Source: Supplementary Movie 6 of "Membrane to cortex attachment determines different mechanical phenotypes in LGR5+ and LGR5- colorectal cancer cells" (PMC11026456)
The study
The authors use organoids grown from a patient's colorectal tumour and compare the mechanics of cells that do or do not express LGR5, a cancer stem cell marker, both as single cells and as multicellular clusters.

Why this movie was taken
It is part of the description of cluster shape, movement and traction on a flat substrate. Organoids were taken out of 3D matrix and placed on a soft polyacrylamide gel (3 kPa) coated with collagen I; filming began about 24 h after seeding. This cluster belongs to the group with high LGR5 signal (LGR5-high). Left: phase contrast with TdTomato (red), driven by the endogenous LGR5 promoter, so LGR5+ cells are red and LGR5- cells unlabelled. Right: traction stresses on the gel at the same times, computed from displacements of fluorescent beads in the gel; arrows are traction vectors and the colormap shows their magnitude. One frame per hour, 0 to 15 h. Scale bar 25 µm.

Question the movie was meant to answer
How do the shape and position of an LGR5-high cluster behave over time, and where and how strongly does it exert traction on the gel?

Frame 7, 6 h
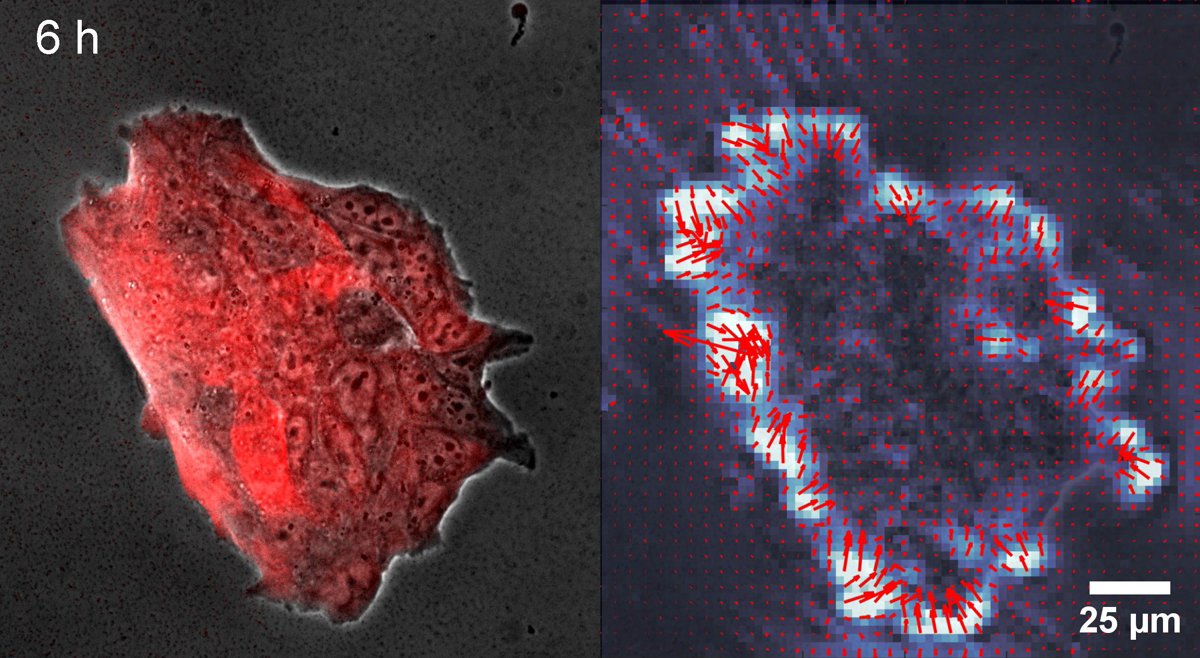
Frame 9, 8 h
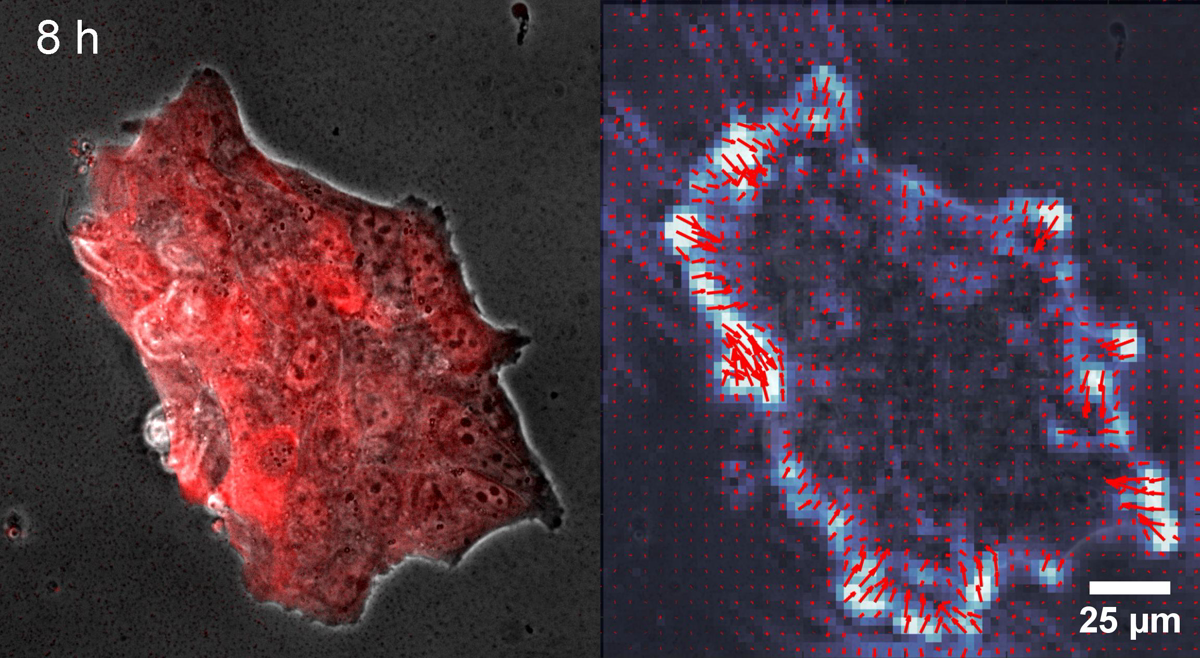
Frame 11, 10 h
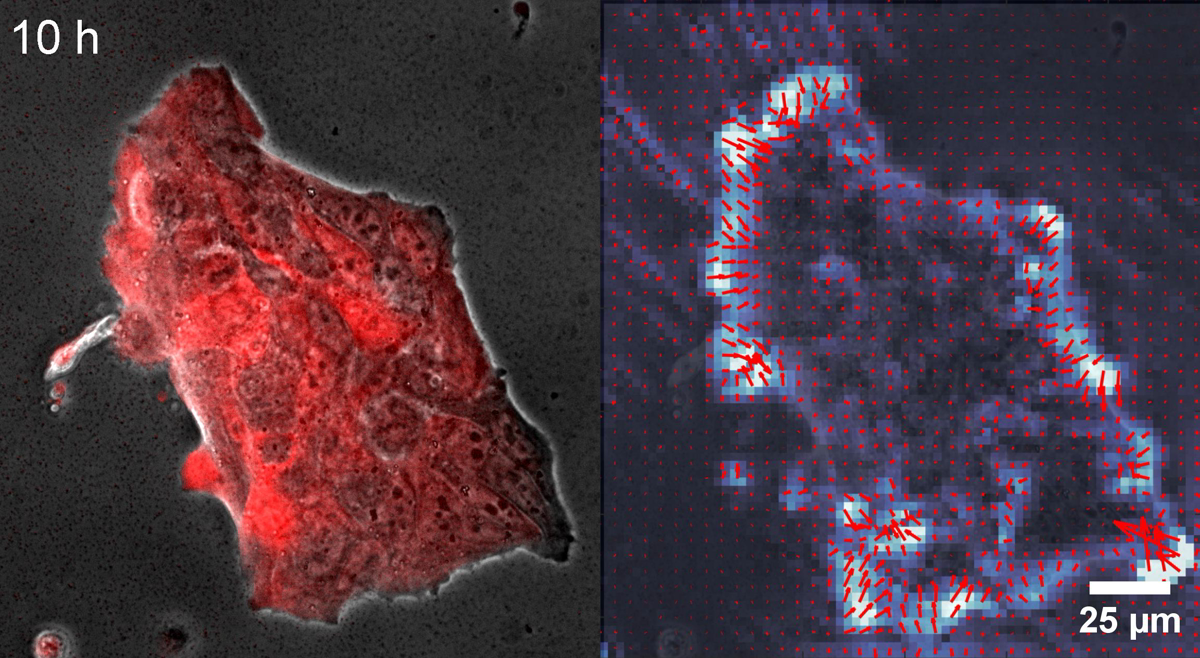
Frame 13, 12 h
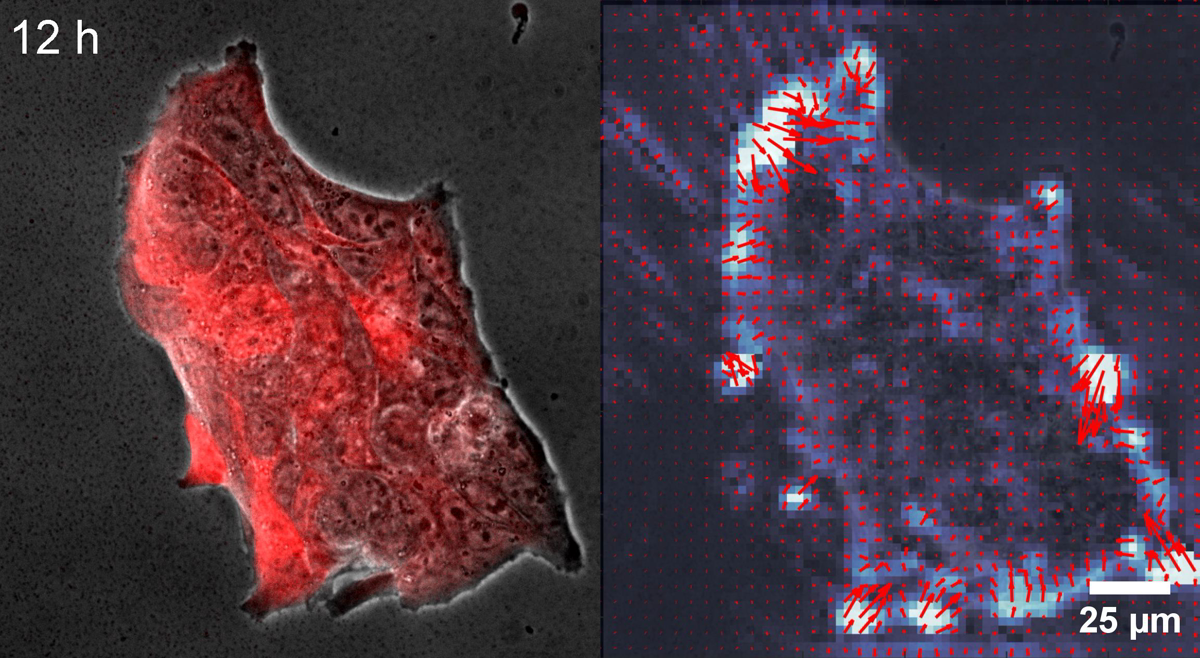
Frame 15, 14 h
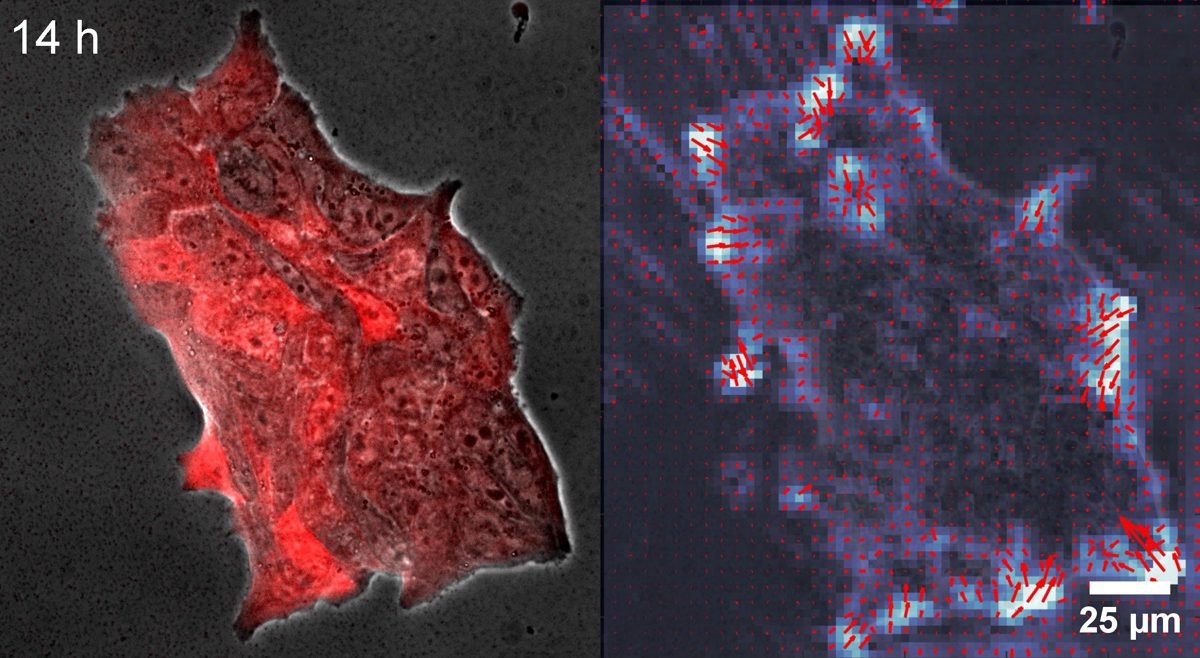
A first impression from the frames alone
Traction at the right-hand anchor runs obliquely along the edge toward the next anchor. Frames: from 8 to 13 h the vectors at this hot spot point down or down and inward, with a clear component parallel to the margin instead of straight toward the cluster interior. The stretch below is mostly weaker, and the tip at its far end pulls up and inward. Established: a contractile edge held only at its ends loads each end along the edge. Inference: the cells here may carry line tension between two adhesions, through an actin cable or taut cortex. The notes describe traction only as inward and never used its direction to test the bridging-edge idea. A contractile stress fibre bundle in one marginal cell could give the same pattern.

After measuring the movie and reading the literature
An edge anchor pulls sideways along the margin
In one tumour-cell cluster, one strong gripping point on the edge pulled the gel obliquely, partly along the edge, for about ten hours, but the movie cannot tell whether one or two stretched edge cells or a taut cable around the cluster is responsible.

What cannot be settled comes first: this movie has no actin or myosin label, no cut, and one LGR5-high cluster, so the cause of the pull is untested.

The pull itself is real. At one anchor on the right margin the traction does not point straight inward. I recovered the drawn arrows, outlined the cluster and split each arrow along and across the margin. The net pull leans 32-89 degrees toward the lower-right tip in 10 of 10 frames from 6 to 15 h. Moving the measuring box leaves the direction unchanged in 9 of 10 frames; frame 9, with three arrows, is weak. It is the longest-lasting oblique site on the margin. The angle itself is not rare: 15% of margin windows lean 50 degrees or more, and the hot spot reaches that in only 3 of the 6 frames first named. Another persistent site, on the left, has chaotic arrows and remains outside the cluster later, so it looks like a gel or tracking fault. The right-hand site has ordered arrows and a quiet background.

The proposed cable between two anchors is not established. The tip does pull partly back toward the hot spot in 10 of 10 frames, but its force lies within 21 degrees of the bisector of its own corner in frames 9-14, as any contracting corner would show. Relative to the local margin both ends converge in only 2 or 3 of 6 frames. The edge bows outward in 6 of 6 frames, and long weak stretches elsewhere converge less often than others (11% of 87 against 28% of 39, not independent). A stained LGR5-high cluster shows no obvious continuous rim of actin or pMLC.

A simpler account is one or two dim cells stretched from the notch at the hot spot to the tip, contracting lengthwise: about 50%. Single LGR5-med and LGR5+ cells do this in Fig. 1i,j, but LGR5- cells do not, and these cells are dim. A cable is about 22%, ordinary local variety about 20%.

The paper shows this cluster in Fig. 3b without analysing direction. The other traction movie is no test. Along-edge force dipoles are already published for epithelial gap edges (PMC4510701). What remains new is one outward-bowed edge in one cluster: a weak lead.

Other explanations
1. Multicellular line tension or actin cable (the first reader's inference). About 22%. For: hot-spot and tip forces have opposed components along their chord in 10 of 10 frames, with a weaker middle. Against: relative to local tangents both ends converge (>0.1) in only 2 or 3 of 6 stated frames (tip values frames 9-14: +0.18, +0.05, +0.10, -0.09, +0.25, -0.05); the edge bows outward in 6 of 6 stated frames, mean 1.3-3.6 µm (0.9-3.9 µm when the mask is shrunk or grown by 1.5 µm), where a free taut cable would be straight or curve in; of 126 gaps (not independent), 11% of 87 long weak ones converge at both ends against 28% of 39 others; the stained LGR5-high cluster in Supplementary Fig. 2c shows no obvious continuous actin or pMLC rim (1 other, fixed cluster). An adherent edge with a cable plus protrusion is not excluded.

2. Ordinary variety of pull direction at one long-lived adhesion site. About 20%. For: 15% of margin windows are >=50 degrees; n = 1 spot chosen because it looked oblique. Against: one sign for 10-11 frames.

3. Traction-reconstruction or gel artefact. About 5%. For: a patch in the same movie misbehaves and outlives the cell edge. Against: low background and ordered, inward arrows on the right.

4. Bright rounded cell beside the spot at 12 h, perhaps dividing. About 3% as main cause. Longest arrows (74 px) fall in that frame, but obliquity precedes and outlasts it.

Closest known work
PMC4510701 (Gap geometry dictates epithelial closure efficiency, 2015; opened), the nearest. Same: force dipoles parallel to the tissue edge, attributed to an actomyosin cable coupled to focal adhesions and pulling inwardly from two sides; shown in MDCK gaps with many measurements. Differs: dipoles belong to edges of negative curvature and perpendicular pull to positive curvature; here a free patient-derived tumour cluster and a slightly outward-bowed edge. Left as new: only this one instance on an outward-bowed edge.

PMC4309897 (epithelial closure over non-adherent gaps, 2015; opened): tangential and radial traction split at an edge with actin cables, non-negligible tangential traction in invading cells; HaCaT sheets, circular gaps.

PMC6802214 (hPSC cornerstone adhesions, 2019; opened): colonies ringed by an actin fence with edge-aligned adhesions and high traction; different cells, no such time course.

PMC10482382 (curvature sensing, 2023; opened): cables at concave edges, focal adhesions at convex edges of MDCK colonies.

PMC4352062 (tension in actin bundles, 2015; listing only, a check, not opened): a lead, not a test.

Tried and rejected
Raw arrow extraction gave reversed arrows at overlaps; removed by a tail test. Pull toward the cluster centre rejected for the hot spot (62-85 degrees off, a check, before cleaning). General link between gap weakness or length and convergence: length rho -0.06 (ns); depth rho +0.20, opposite to the cable idea; inward bow rho +0.27 (p about 0.002, gaps not independent), which agrees with the published curvature rule while the target edge does not. A second persistent pair on the left margin was considered as a repeat and rejected as unreliable. Conversion to Pa not attempted.

